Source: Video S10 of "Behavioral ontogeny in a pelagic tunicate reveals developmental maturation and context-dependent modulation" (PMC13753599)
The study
The authors film larvae, juveniles and adults (inside or outside their filter-feeding house), track body points with DeepLabCut, and describe posture and movement with principal components, clustering and a hidden Markov model.

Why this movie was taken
It is an example clip of a juvenile (about 16–18 h after fertilization, kept at 13°C) during a period the model assigned to one of its 13 hidden states, called S10. Animals are wild-derived, untreated and unlabelled; there is no fluorescent marker. One monochrome camera view shows a round agarose arena, 10 mm across and 3 mm deep, filled with filtered sea water. Lighting is infrared dark-field, but the frames have a pale background with dark objects, so contrast may be inverted. Original recordings were at 30 frames/s; the clip's playback rate is not stated. Tracking calibration was 11.56 µm per pixel; whether it holds for this file is unsure. No clock or scale bar is visible in the frames supplied.

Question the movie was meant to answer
What do the juvenile's body shape, tail movement and path look like during this state?

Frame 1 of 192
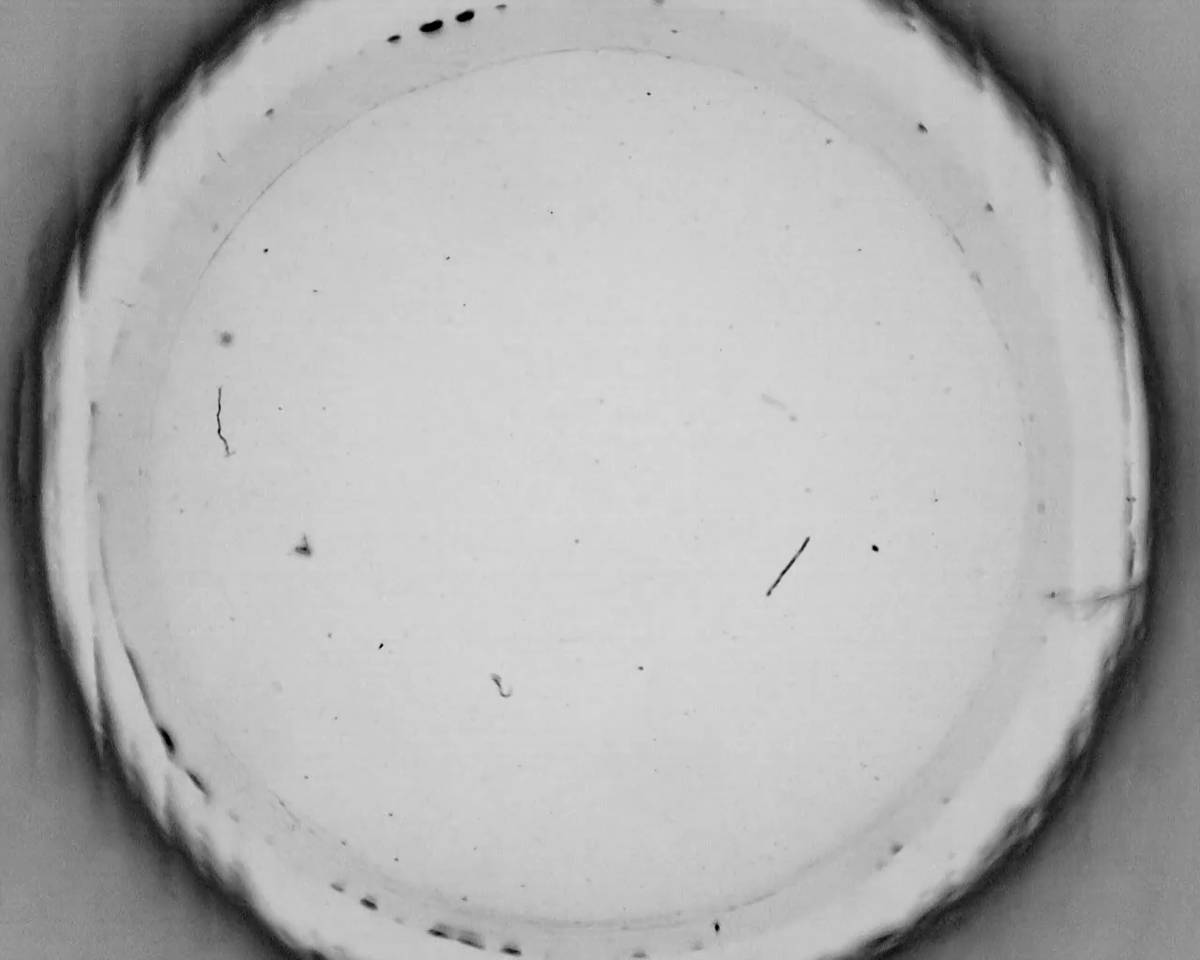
The system is a single *Oikopleura dioica* juvenile, a chordate with a compact trunk and a muscular tail. In this species, a notochord stiffens the tail while bands of muscle cells on either side bend it, driven by motor neurons largely in the caudal ganglion at the tail base. A brain with a gravity-sensing statocyst supplies sensory input from the trunk. Alternating contraction of the two bands sends bends along the tail and pushes water backward; contraction on one side holds the tail curled. By this age the tail has normally shifted its angle to the trunk, and the trunk epithelium secretes the mucous house in which the tail later pumps water for feeding.

The experiment asks which combination of posture, tail movement and path characterises one model-assigned state, probably S10, in an untreated animal free to swim or rest.

Here the juvenile lies in open water away from the arena wall, with no visible house. Its thicker end is probably the trunk, and the thin tail bends strongly into a hook, giving the body a J shape. This bend requires either uneven muscle activity or a passively held curl; one frame cannot separate a beat from a sustained posture, or show whether the animal is travelling.

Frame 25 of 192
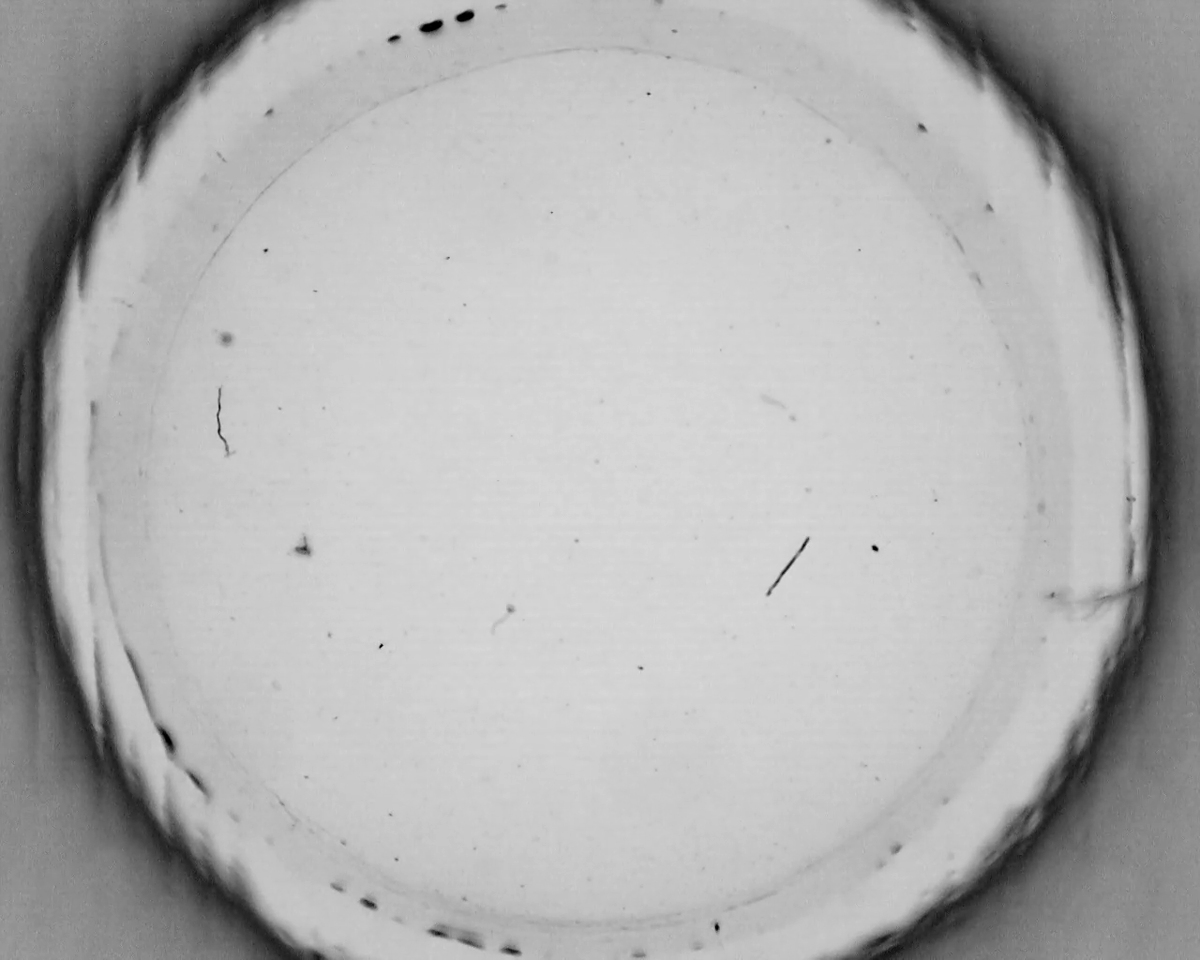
The juvenile is swimming trunk-first, with its tail bending to alternate sides in a regular rhythm. Over these 24 frames it advances nearly two body lengths through open water on a gently curving path, and its ground per frame rises from about 0.06 to about 0.1 body lengths. The bend changes sides every two or three frames, so the left and right muscle bands are probably contracting alternately, driven by caudal ganglion motor neurons, while the notochord resists shortening so that contraction becomes bending.

The apparent cycle lasts about four to five frames, but it is probably not the true beat. From frame to frame the new bend appears first near the tip and then nearer the trunk, the wrong direction for a wave that pushes water backward and the trunk forward. The camera has probably caught a faster beat late in each cycle, so that a base-to-tip wave looks reversed. At 30 frames/s the slowest such beat would be about 24 per second.

By the end the trunk looks rounder and the whole animal fainter, so it has probably risen, sunk or pitched, and part of its travel may be vertical. No house surrounds it, so this beating propels the body rather than pumping water through a filter.

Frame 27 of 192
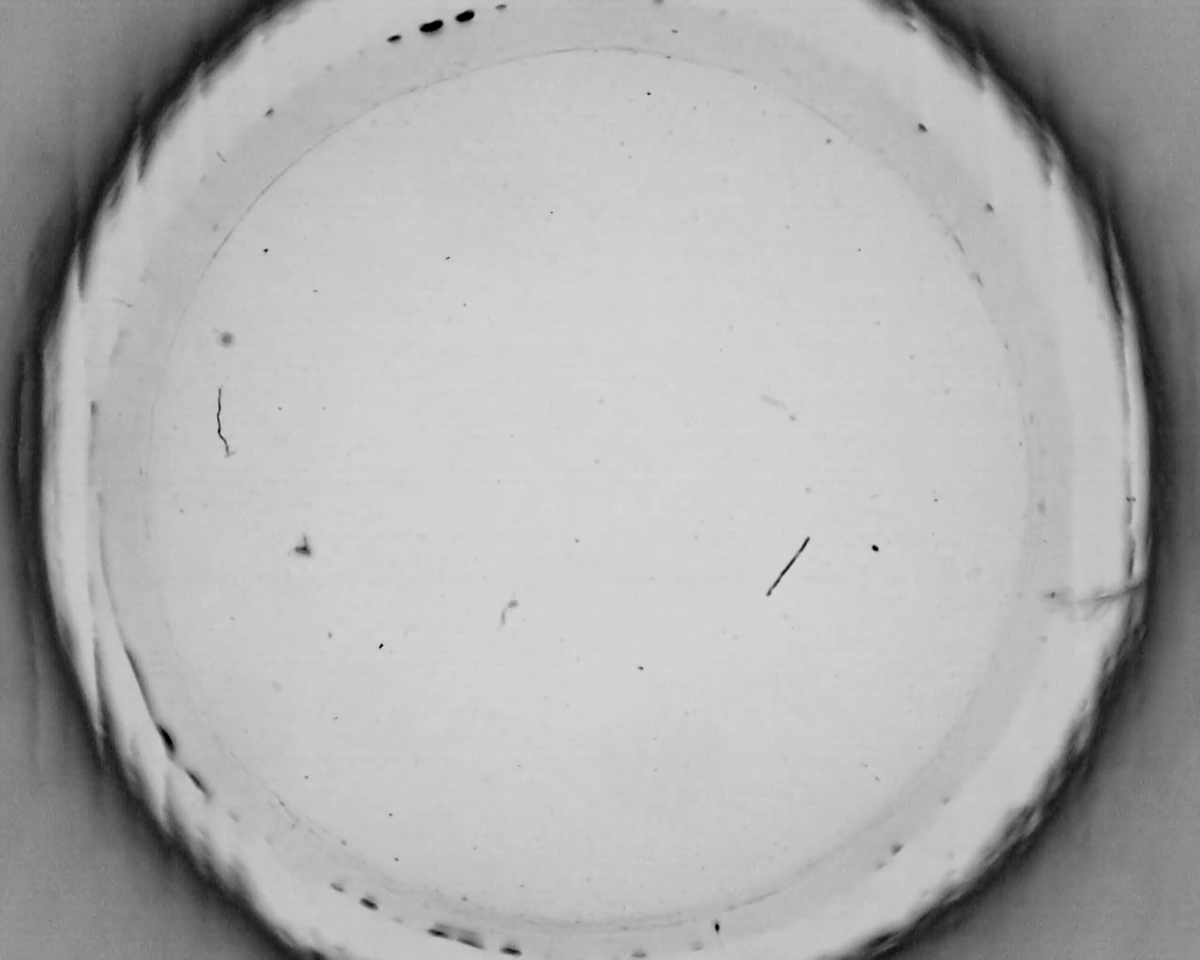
The juvenile keeps swimming, and its tail changes shape in every frame. The tail trails behind the trunk in a shallow curve, then arches more sharply near its base, then swings closer under the trunk with a slight double bend. The bend is therefore being reshaped within single frames, which supports active, alternating contraction of the two muscle bands over a held curl. Three samples still cannot give the beat frequency, because whole cycles could fall between frames.

The trunk advances only about a fifth of a body length, mostly in the second step. That unevenness may reflect thrust varying through the tail beat, or motion along the viewing axis.

The trunk outline goes from round to elongated while the animal stays blurred, so the body is probably pitching or rolling. The trunk may also be recoiling against the tail's sideways push, so this small shift does not establish a deliberate turn.

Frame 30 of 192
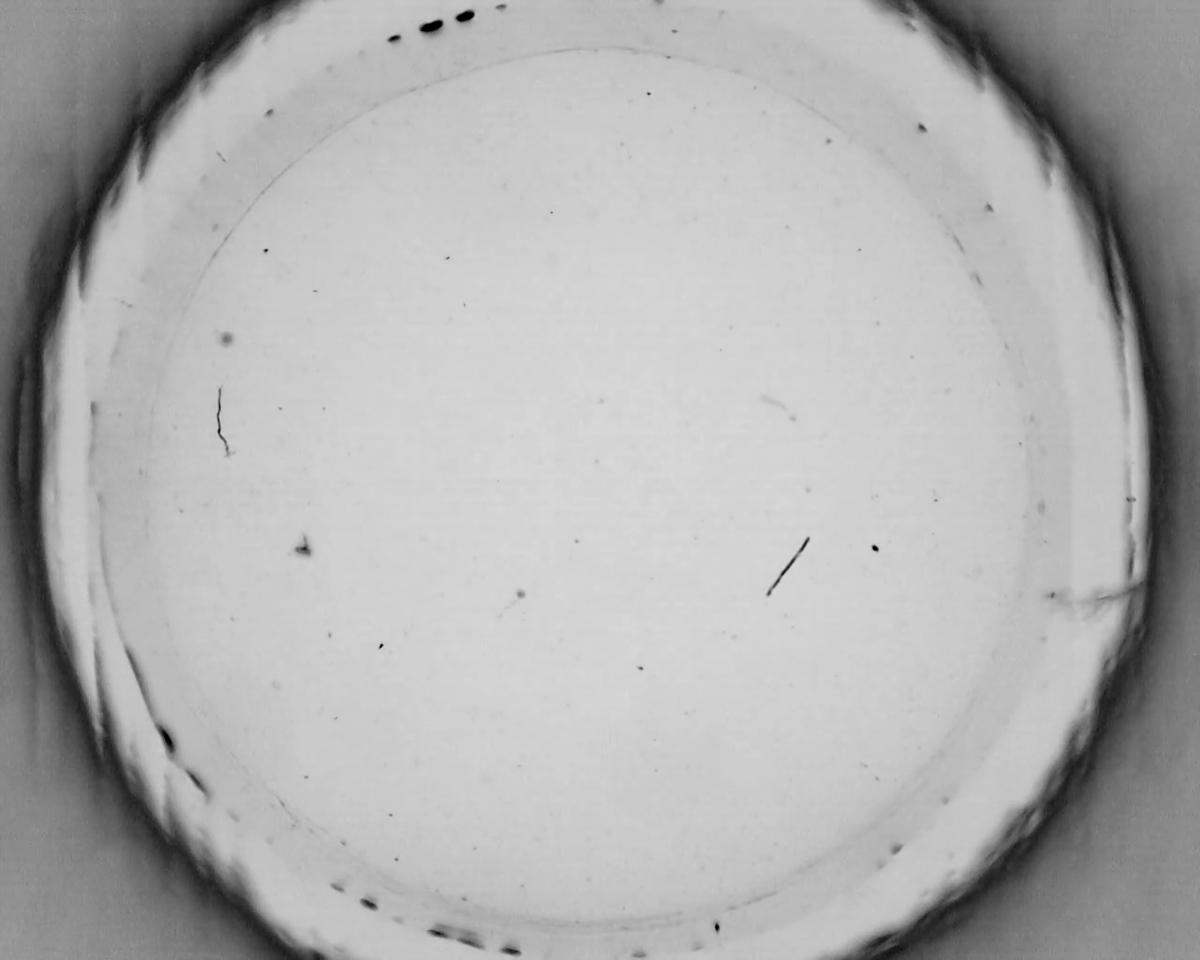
The juvenile is still swimming trunk-first, and its bend reverses sides from one frame to the next. The tail arches one way, then hooks the other way behind a newly reoriented trunk. This bend becomes shallower in the next frame, leaving the tail almost straight with a faint ripple. That sequence fits one muscle band taking over from the other, with the bend then passing along the notochord-stiffened tail or relaxing. A roll could also flip the projected bend, and a fast beat could hide whole cycles between frames.

The trunk barely advances during the reversal, then moves faster as the tail straightens, covering about a third of a body length in total. Thrust probably varies through the stroke, though movement along the viewing axis could contribute. The trunk changes from elongated to compact and round, so the animal is probably pitching and showing the trunk more end-on. It keeps roughly the same heading, so the trunk's swing looks more like recoil than a turn.

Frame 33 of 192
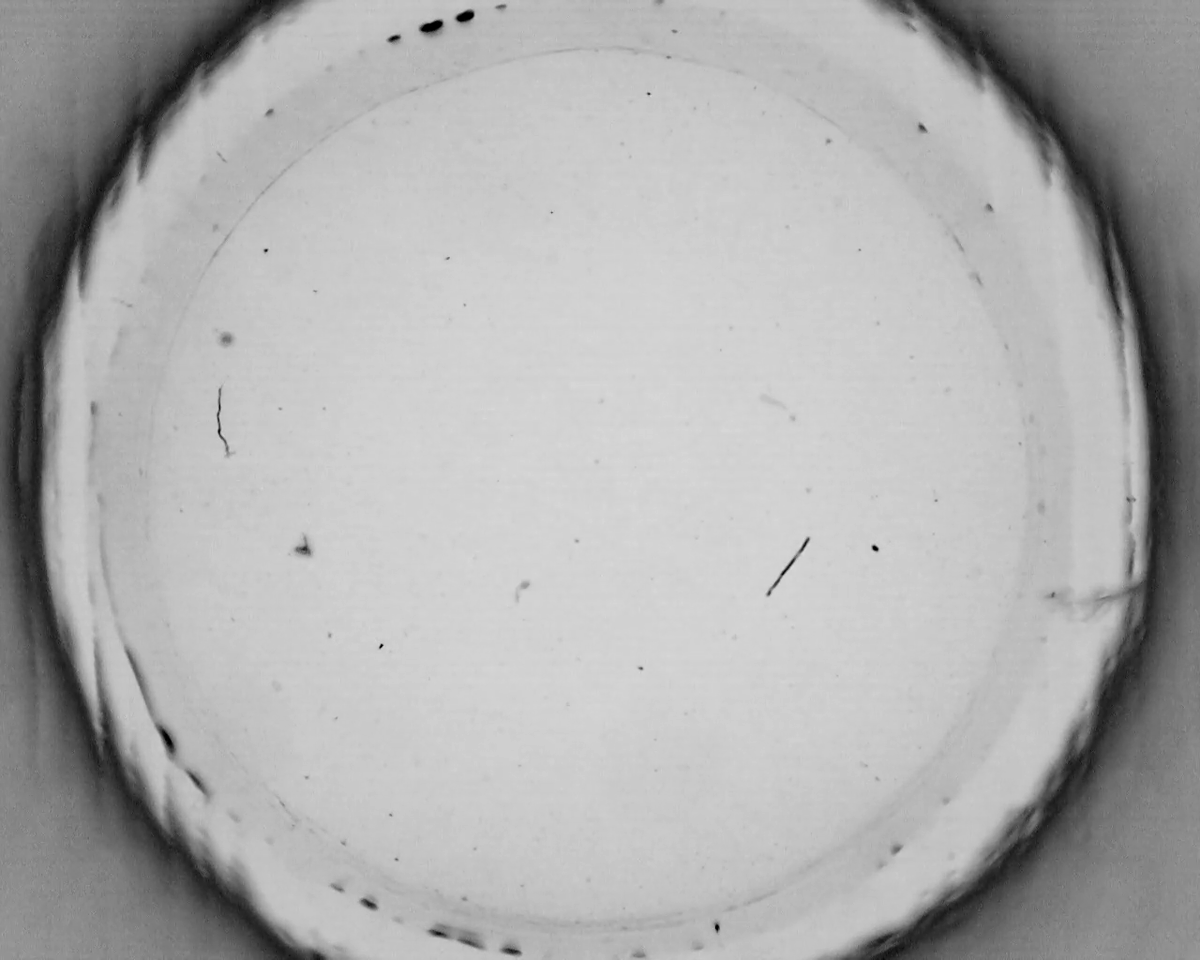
The juvenile is still swimming trunk-first, and its tail now stays bent to one side for three frames. The nearly straight tail first arches into a deep C, then the curve opens. One muscle band has probably shortened against the notochord and is now relaxing. This is not a held contraction: a half-cycle of two or three frames is what the apparent rhythm of the earlier swimming would give, and a faster beat caught at similar phases would look the same.

The trunk moves about a quarter to a third of a body length in total, with its steps lengthening as the curve opens. This again suggests thrust varies through the stroke, though motion along the viewing axis could contribute.

The trunk lengthens in outline while the visible tail becomes shorter. The notochord prevents much real shortening, so the tail is probably tilting out of the image plane as the animal pitches or rolls.

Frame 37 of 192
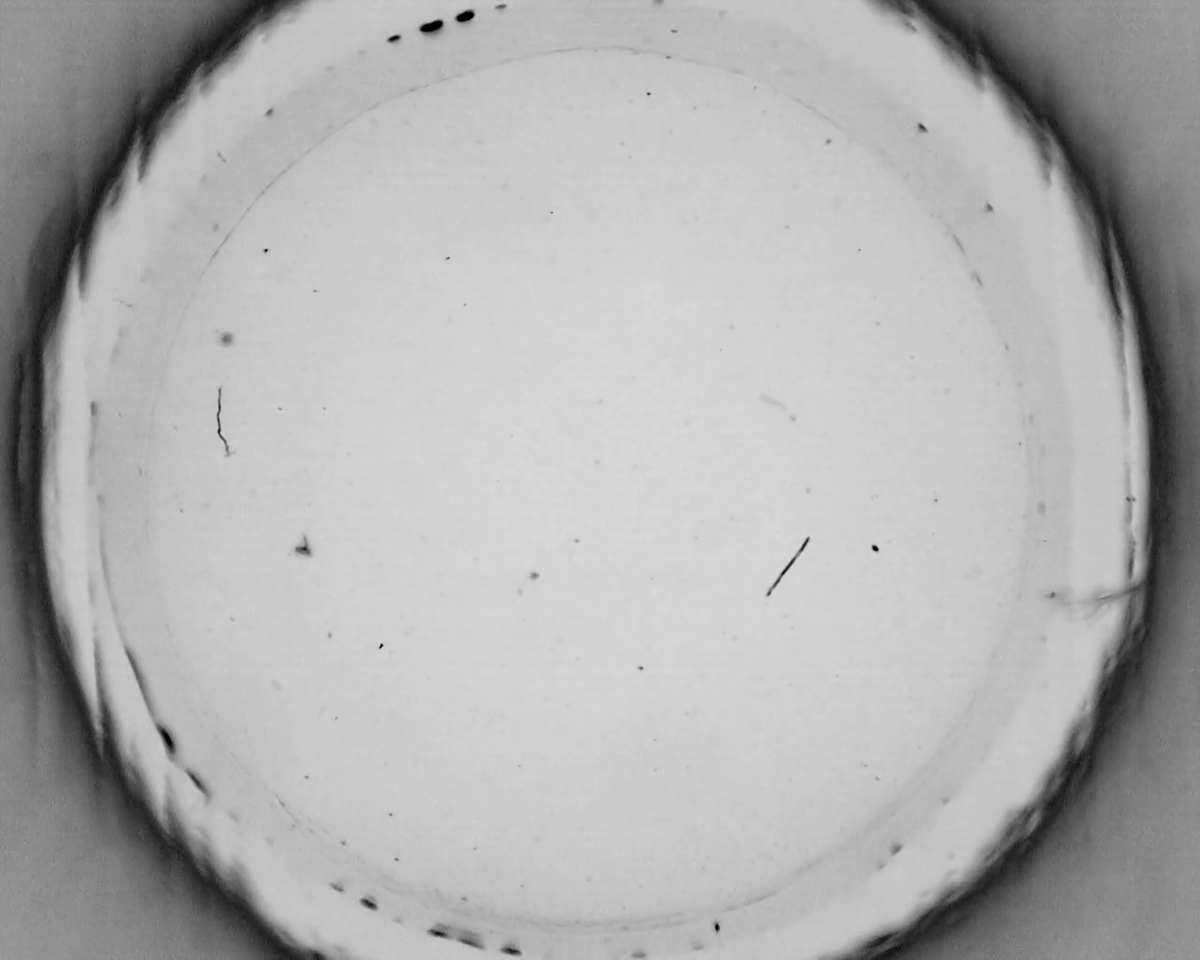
The juvenile keeps swimming trunk-first, and its body has probably pitched so that more of its long axis points along the line of view. The trunk goes from elongated to compact, round and darker, as expected if it is seen more end-on. Meanwhile the tail fades from a clear curve to a faint trace, ending as a weak patch that looks separated from the trunk. The notochord prevents the tail from really shortening this much, so it is probably tilted out of focus, turned to show less of its flattened blade, or smeared by a fast beat.

The trunk still advances about a third of a body length along its previous heading, and hardly at all in the last step, so propulsion continues unevenly, perhaps partly along the viewing axis. At frame 34 the tail hooks to the side opposite the previous bend, so the two muscle bands are probably still alternating. After that the tail is too faint to show which one is contracting, or whether the beat has changed.

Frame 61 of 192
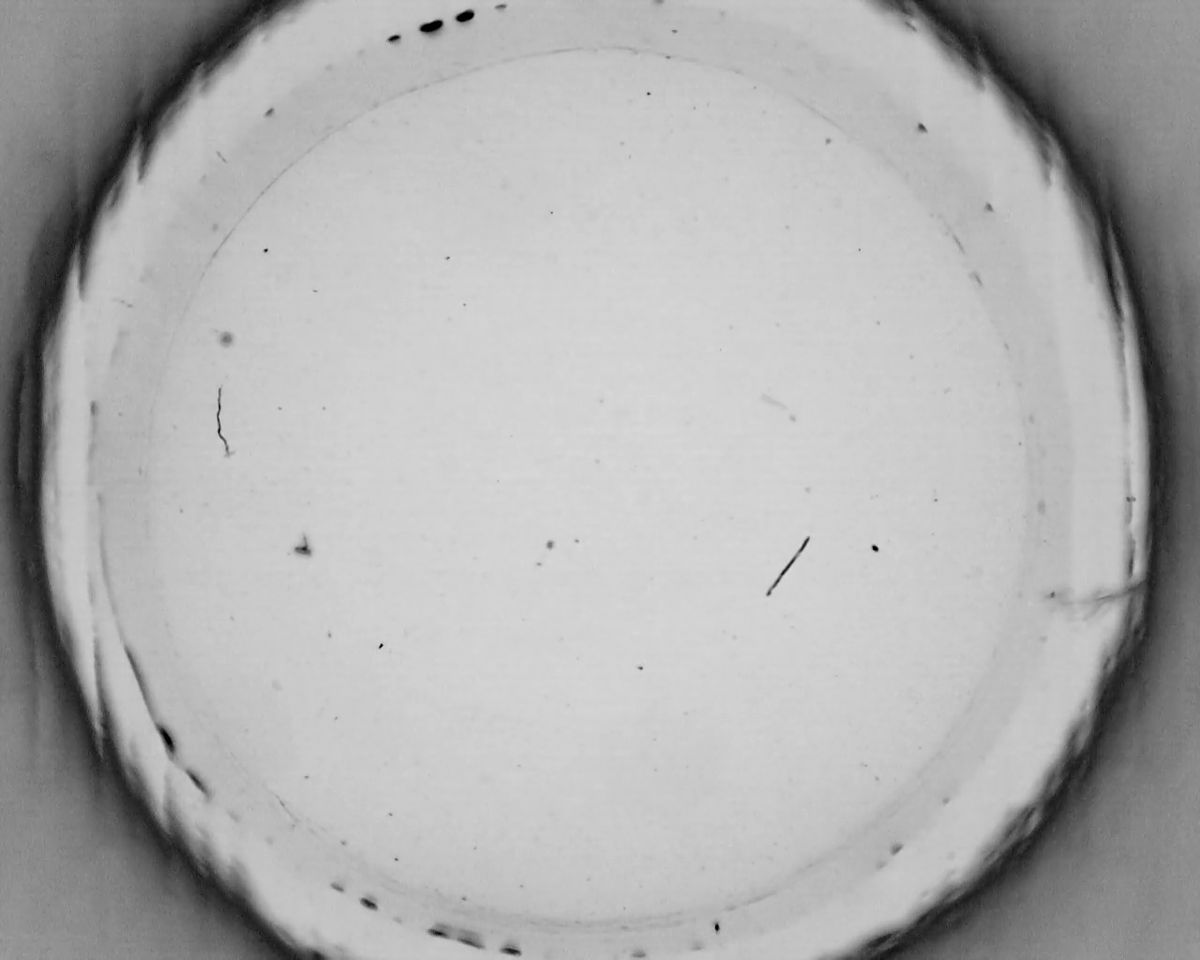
The juvenile slows, then stops beating its tail altogether for a moment. It first carries on along its previous heading in progressively shorter steps, covering nearly a body length. A dark spot, probably a bend or the tail tip seen nearly end-on, flashes behind the trunk at frames 39, 42 and 46, so the muscle bands are probably still working while it slows.

From about frame 50 to frame 60 the tail is a faint, nearly straight streak that does not change, and the trunk keeps the same place and darkness. A beating tail would alter both, so the caudal motor circuit has probably paused, leaving the muscles relaxed and the notochord holding the tail out behind. Water drag halts an animal this small almost as soon as thrust ends. If the clip runs at 30 frames/s, the pause lasts a little over a third of a second. The trunk shows no drift or steady change in size, so there is no sign of sinking during it, although this view is insensitive to depth.

At frame 61 the dark spot returns at the far end of the streak while the trunk has not yet moved, probably the first bend of a new stroke.

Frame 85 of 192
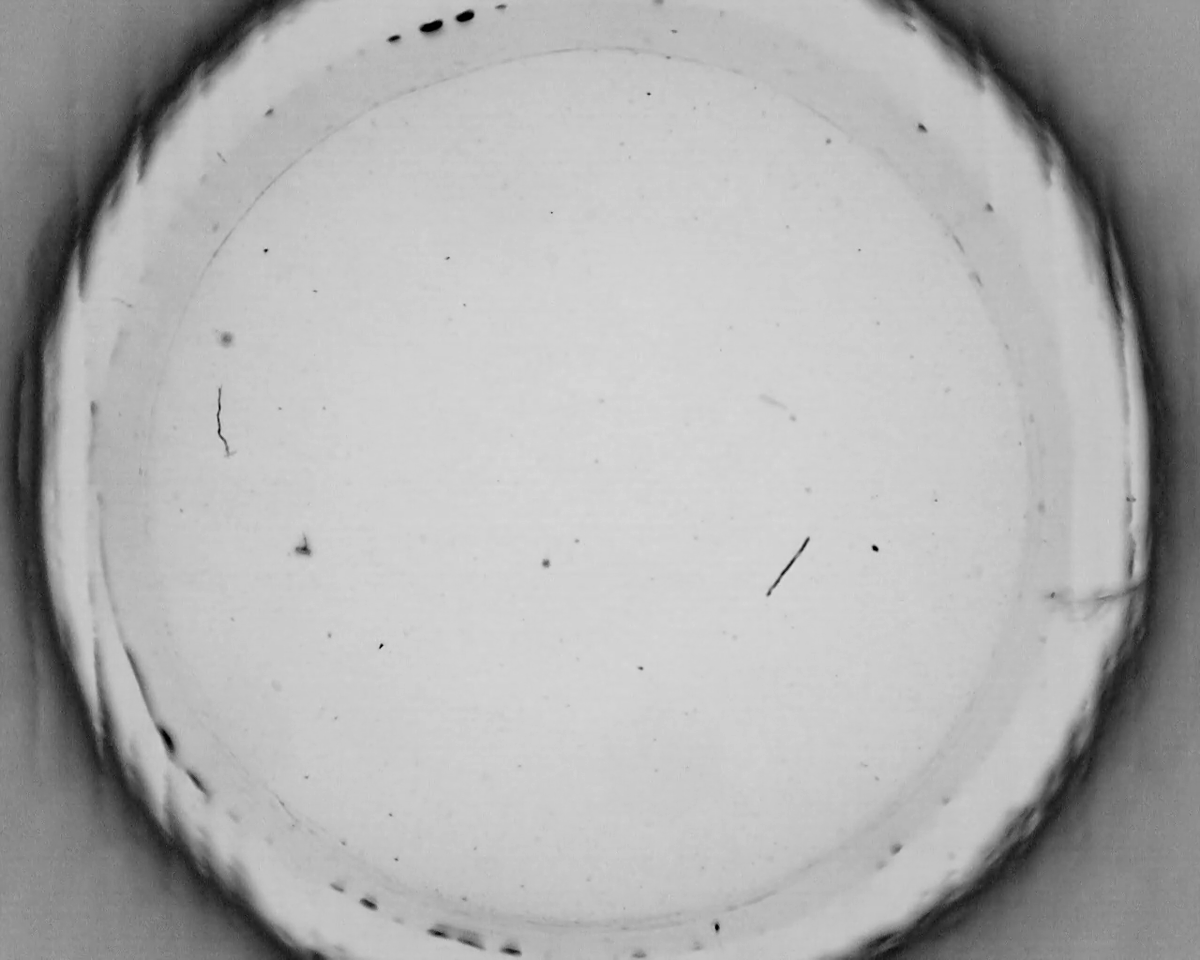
The juvenile turns itself round and begins a slow, regular tail beat. Between frames 61 and 62, just after the tail bend reappeared, the trunk jumps about a third of a body length back toward its own tail. Through frame 72 the body is a dark blob, round or two-lobed, as expected if it pitches through the line of view with trunk and tail overlapping. From frame 73 the small dark patch, probably a tail bend or the tip seen nearly end-on, lies on the opposite side of the trunk. The animal has therefore probably swung end over end and now points back along its former path. A strong one-sided contraction after the pause could drive this, but the pivot is too fast and too end-on to follow.

The patch then recurs at frames 73–74, 78–79 and 83–84, always behind the trunk, close in one frame and farther out in the next. Repetition every five frames fits a rhythmic beat, with the two muscle bands probably alternating although only one extreme of each cycle is visible. The trunk creeps away from the patch by less than its own diameter, so this beat gives weak trunk-first thrust, or most of the thrust is along the line of view.

